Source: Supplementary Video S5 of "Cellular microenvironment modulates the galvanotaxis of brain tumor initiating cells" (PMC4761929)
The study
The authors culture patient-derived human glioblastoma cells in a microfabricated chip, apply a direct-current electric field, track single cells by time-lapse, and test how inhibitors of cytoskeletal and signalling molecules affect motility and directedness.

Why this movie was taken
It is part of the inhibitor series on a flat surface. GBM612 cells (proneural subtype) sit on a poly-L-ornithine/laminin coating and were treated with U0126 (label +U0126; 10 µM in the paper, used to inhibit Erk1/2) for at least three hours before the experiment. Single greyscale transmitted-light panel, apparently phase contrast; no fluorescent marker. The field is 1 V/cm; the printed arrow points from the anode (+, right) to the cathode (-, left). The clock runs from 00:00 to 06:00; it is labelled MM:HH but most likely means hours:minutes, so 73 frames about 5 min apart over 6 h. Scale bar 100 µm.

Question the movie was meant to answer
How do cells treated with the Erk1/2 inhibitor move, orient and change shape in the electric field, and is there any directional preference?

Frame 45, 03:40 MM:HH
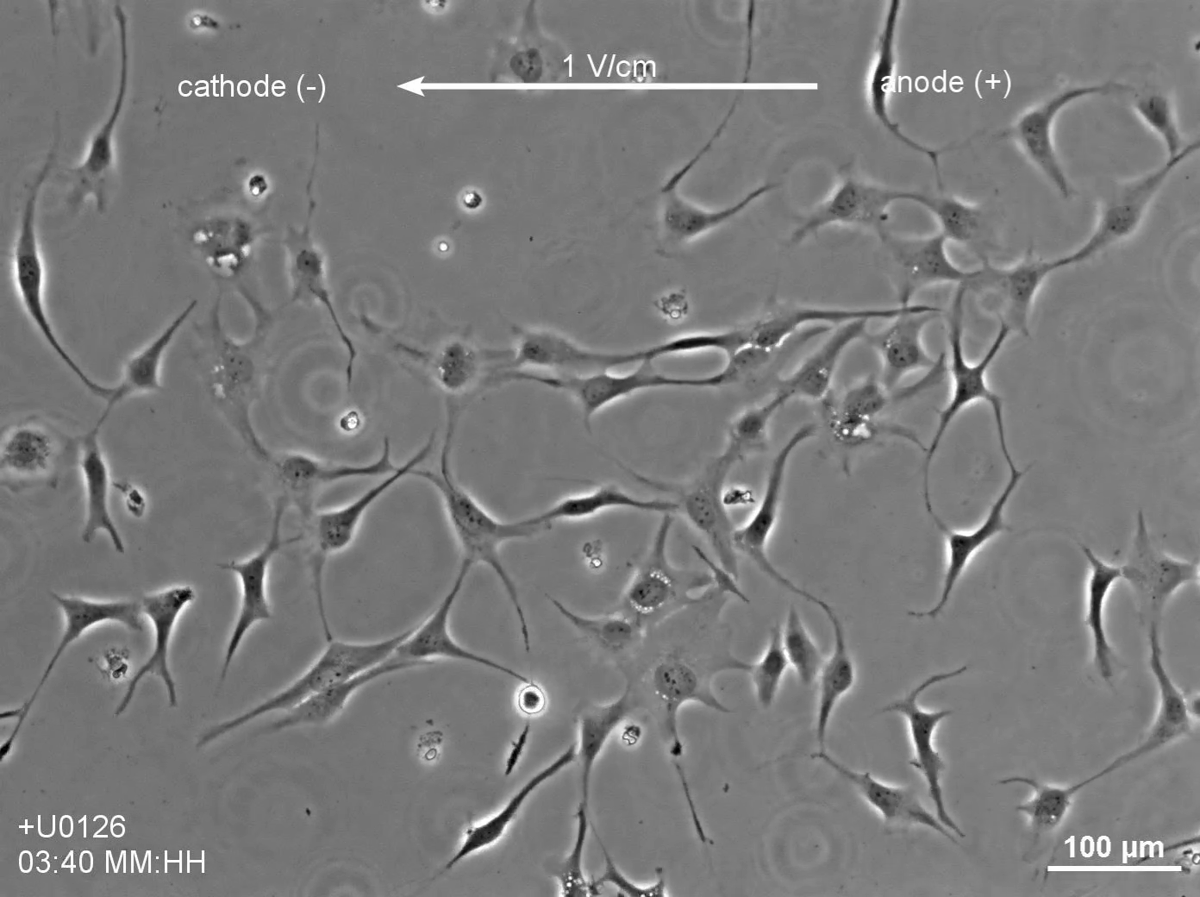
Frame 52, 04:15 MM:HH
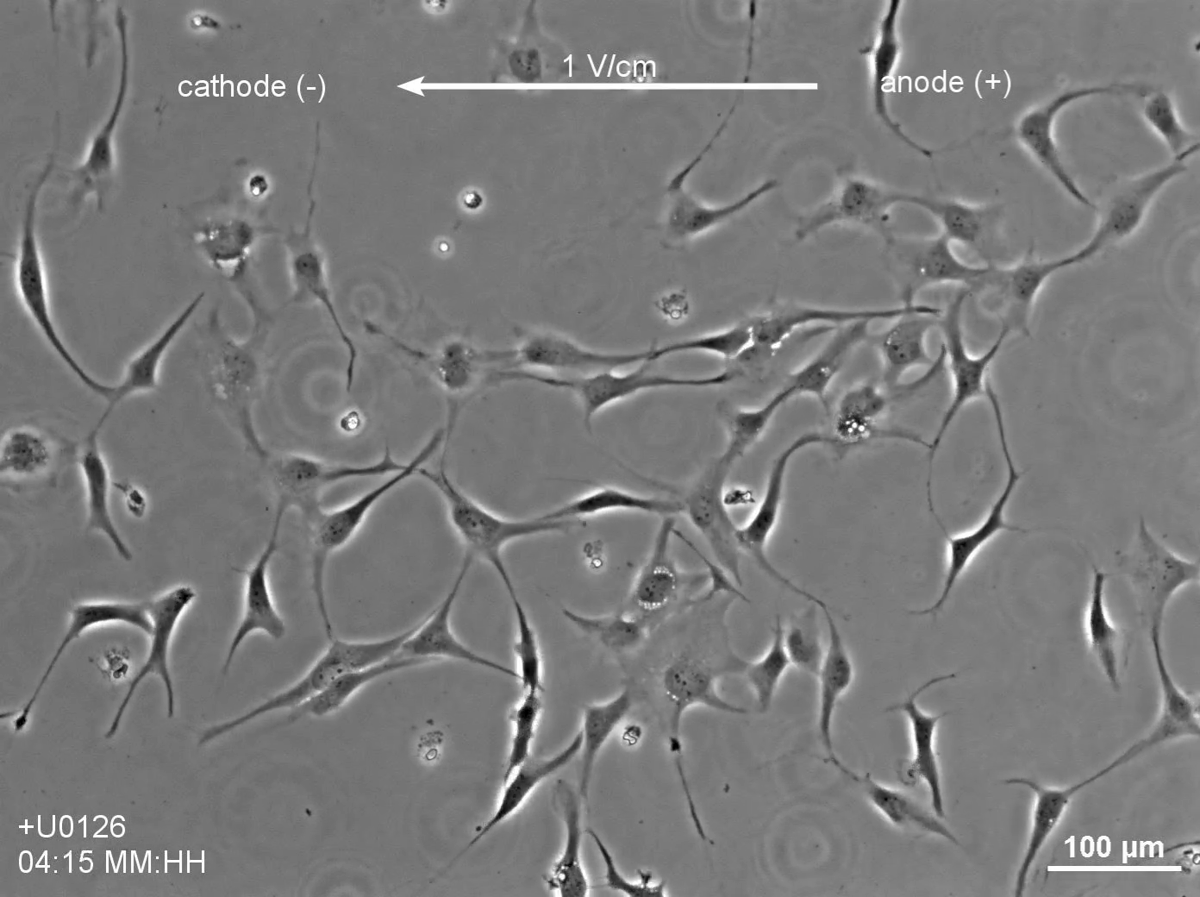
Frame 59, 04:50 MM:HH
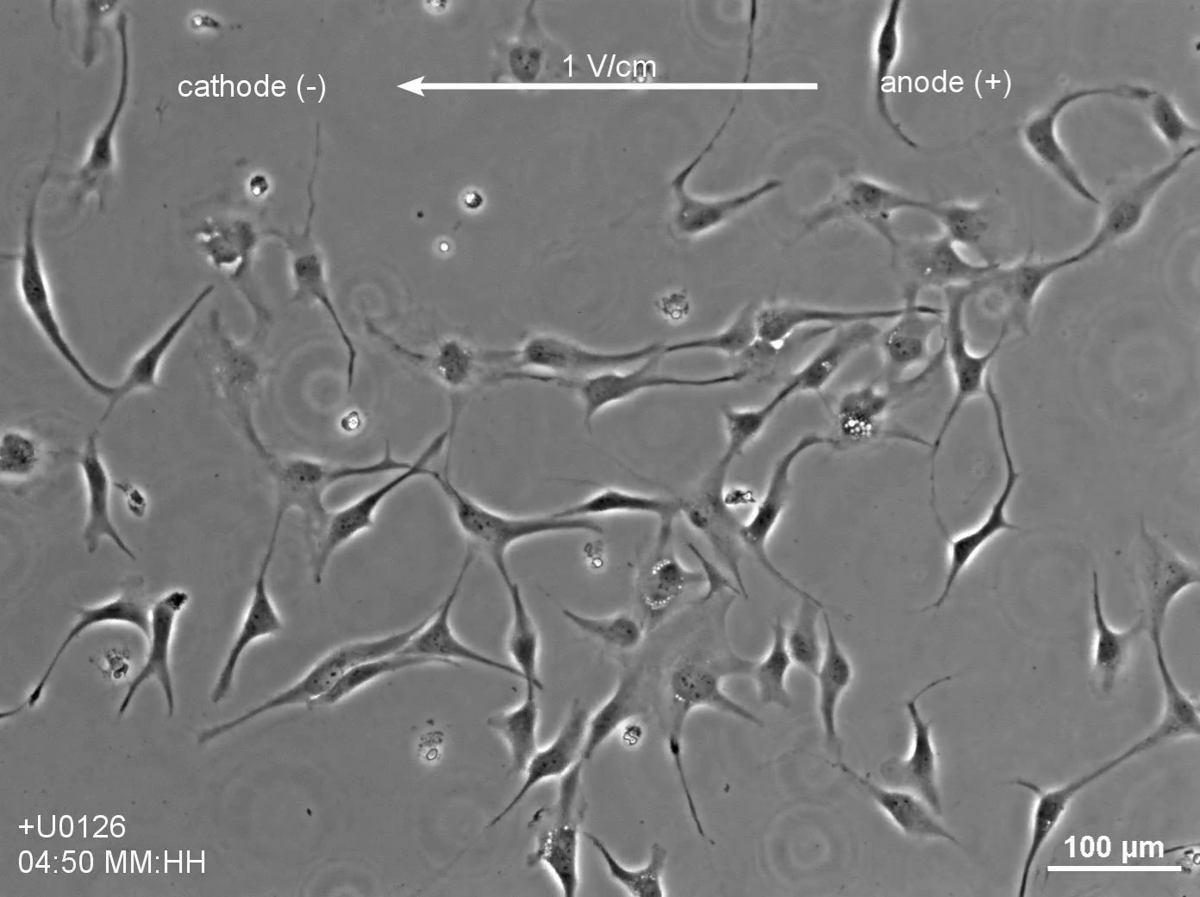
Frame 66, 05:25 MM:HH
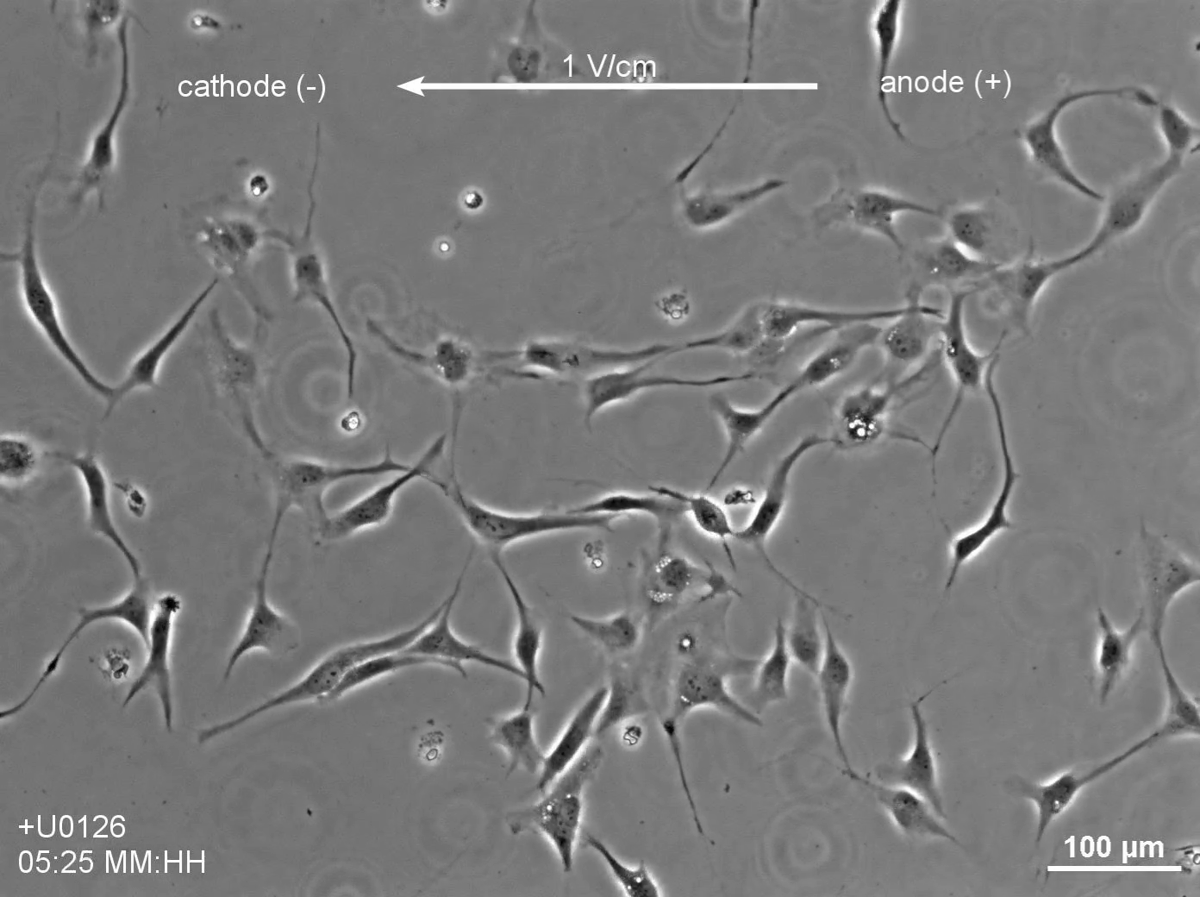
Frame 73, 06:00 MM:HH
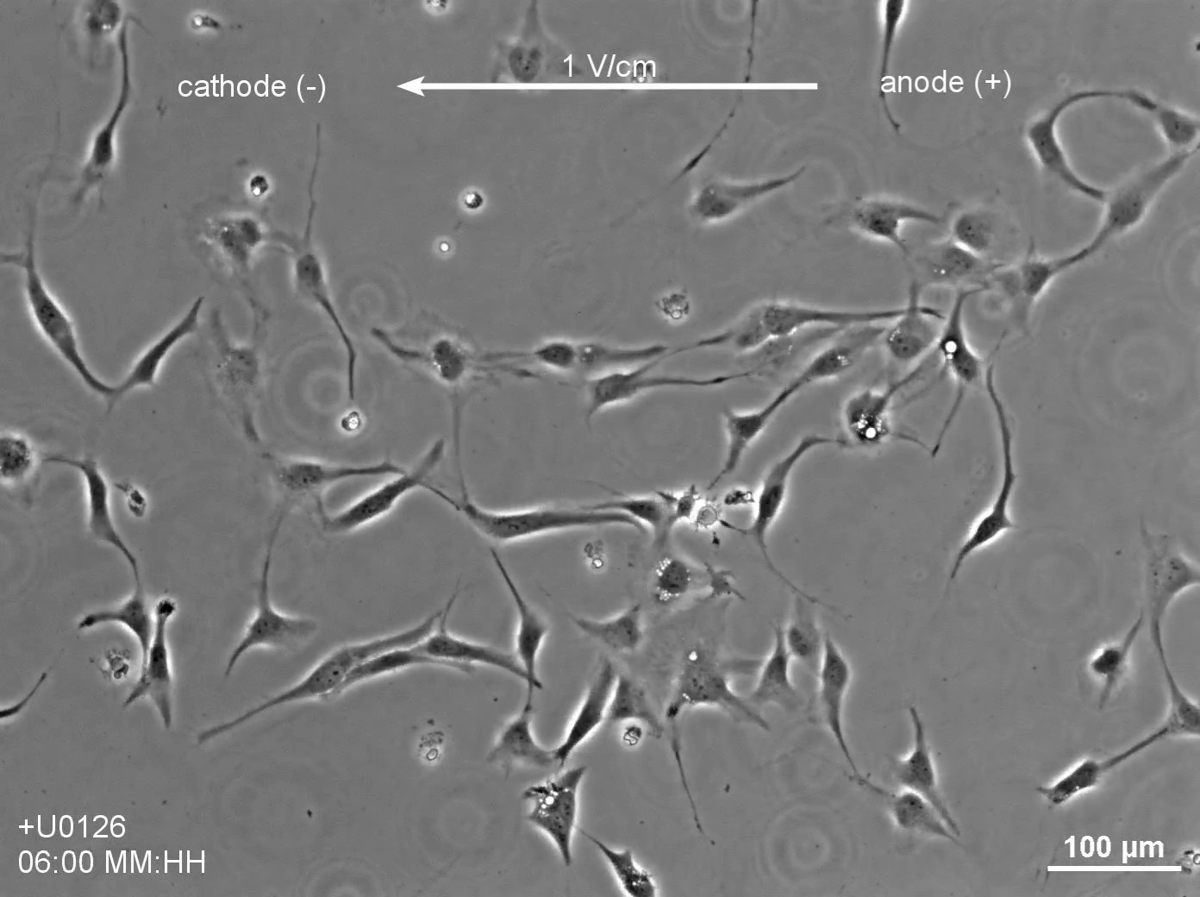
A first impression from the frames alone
Near-simultaneous appearance of single large vacuoles in separated cells. Frames: dark folds or a ring appear around 05:15–05:25, and round refractile bodies about 5–8 µm wide sit in three cells by 05:35–05:45, after more than five hours without such bodies there. Inference: the matching timing points to a shared trigger, such as a change in medium or pH, accumulated electrode products or osmotic change causing macropinocytosis; alternatively a batch of floating particles settled and was engulfed.

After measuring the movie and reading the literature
Tumour cells form bright vacuoles from membrane folds
Three glioblastoma cells each gain one large bright body within about ten minutes, and the sequence looks like ordinary cell drinking (macropinocytosis), which drug-free cells of the same line also show at scattered times; why three coincided is untested.

Two tests could not be run and should be stated first: no fluid tracer shows what the bodies contain, and no other chip position or no-field movie shows whether a shared cue acted.

What is seen is clear. Three of three named cells gain one large bright body with onsets in frames 65-67, about ten minutes. In the lower flat cell a dark ring becomes a disc that moves toward the nucleus and gathers small satellites. In the right-hand cell, speckled folds turn into an 8 µm disc. In the upper-row cell, one frame of black folds is followed by a 5 µm disc that fades. Background and stage position are stable. Folds precede the disc clearly in two of three cells; inward movement is clear in one and shrinkage in one.

This course is that of macropinocytosis, in which ruffles close over a gulp of medium. The strongest comparison is Video S1, drug-free cells of the same line: about 11 of the 16 strongest candidates look like bodies of this kind, and three checked enlarged show folds or ruffles beside the new disc. The Erk inhibitor is therefore not required. The electric field may matter, since every movie opened has one. The S3 and S4 candidates viewed gave no such event, but those movies are sparser, nine S4 candidates were not viewed and one S4 cell has changing bright bodies; no PI3K or ROCK dependence is claimed. S2 offers one ambiguous event.

The shared trigger is weakened, not excluded. Other cells in this field carried or formed bright bodies from the first frames, and a bottom-edge ruffling cell did so from about frame 38. A crude ruffle count climbs gradually with no evident step at frame 64. Speaking for a trigger, three previously clear cells starting together would occur by chance in under 1% of simulations if they were the only events, and S1 shows no such triple among the events viewed. With five to eight events the chance is 3-23%, and the cluster was picked after the fact.

In the passages read, Fig. 4 and the supplement, the source paper reports migration only. Ruffle-derived vacuoles in glioblastoma have already been filmed and labelled with a fluid tracer, and macropinocytosis is known as constitutive or EGF-stimulated; this medium contains EGF and FGF. The event is real and most likely ordinary cell drinking. Only the timing remains unexplained, in three cells of one movie.

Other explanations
1. Acute shared trigger (pH, electrode products, osmotic or medium change) acting through macropinocytosis, about 20%. For: 3 onsets in about 10 min, plus consolidation in a fourth cell and a low chance value if only three events count. Against: most cells do not respond; no evident step in the ruffle proxy; Ag/AgCl electrodes embedded in agarose; the passages read mention no medium exchange during recording. Not excluded.
2. Slow rise in ruffling with field or U0126 exposure time, about 10%. For: speck count rises about fourfold. Against: proxy includes drifting dots and cell crowding; no no-field or vehicle-matched movie.
3. Particles settling and being engulfed, about 5%. Against: folds or a ring come first, then the body shrinks (1 of 3) or gains satellites (1 of 3); folds precede discs in S1. A single 5-min gap could hide arrival.
4. Bodies lying on top of cells, blebs or another vacuole type, about 7%. Against: they lie within the cell outline with a dark surround and the cells stay intact. Phase contrast alone cannot settle it.
5. Drug-induced vacuolation (methuosis), about 3%. Against: drug-free S1 shows the same.
6. Image artefact: excluded by 6-9 frames of persistence and stable background.
Rivals 1 and 2 concern timing, 3-5 identity; the percentages are judgements and do not sum to one.

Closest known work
Nearest: PMC3118192 (opened in passages): phase-contrast time-lapse of U251 glioblastoma cells; macropinosomes enter from ruffles, fuse, move perinuclear, and most phase-lucent vacuoles take up Lucifer Yellow. Same: tumour type and visual course. Different: many vacuoles induced by MIPP, no field.
PMC4329815 (opened in passages): review; macropinocytosis is constitutive or EGF-stimulated in normal and cancer cells.
PMC8355319 (opened in passages): macrophages; ruffles seal into macropinosomes and LY294002 blocks sealing, not ruffling.
PMC6468498 (not opened, search listing only): macropinocytosis genes in glioblastoma.
Searches joining macropinocytosis to galvanotaxis, DC fields and U0126 listed no matching report. What is left as new: only the unexplained coincidence of three events in one field of view, once.

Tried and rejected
Automatic bright-blob onset counts in five movies: they recover the three bodies, but most hits outside S1 are halos at cell concavities, debris or mitosis, so totals are not used as rates. A check lost its text and did not reach S3 or S2; a check reran it, and the S2 list was truncated.
Drug comparison: dark specks per frame S1 7.76, S5 1.48, S3 1.03, S4 0.54, confounded by cell density and drifting dots, so no drug effect is claimed.
Against a clean S4 negative: one S4 cell near (373,562) and (346,557) has bright perinuclear bodies that change and brighten (frames 60-95) without visible folds; 9 of 25 S4 candidates were not viewed. S4 is therefore not evidence for PI3K dependence.
S2 event (frames 26-38): ring then bright body beside a dark cell body, no clear preceding fold; ambiguous, kept only as possible.
The rounded cell near (700,495) in frames 66-73 looks like mitosis.

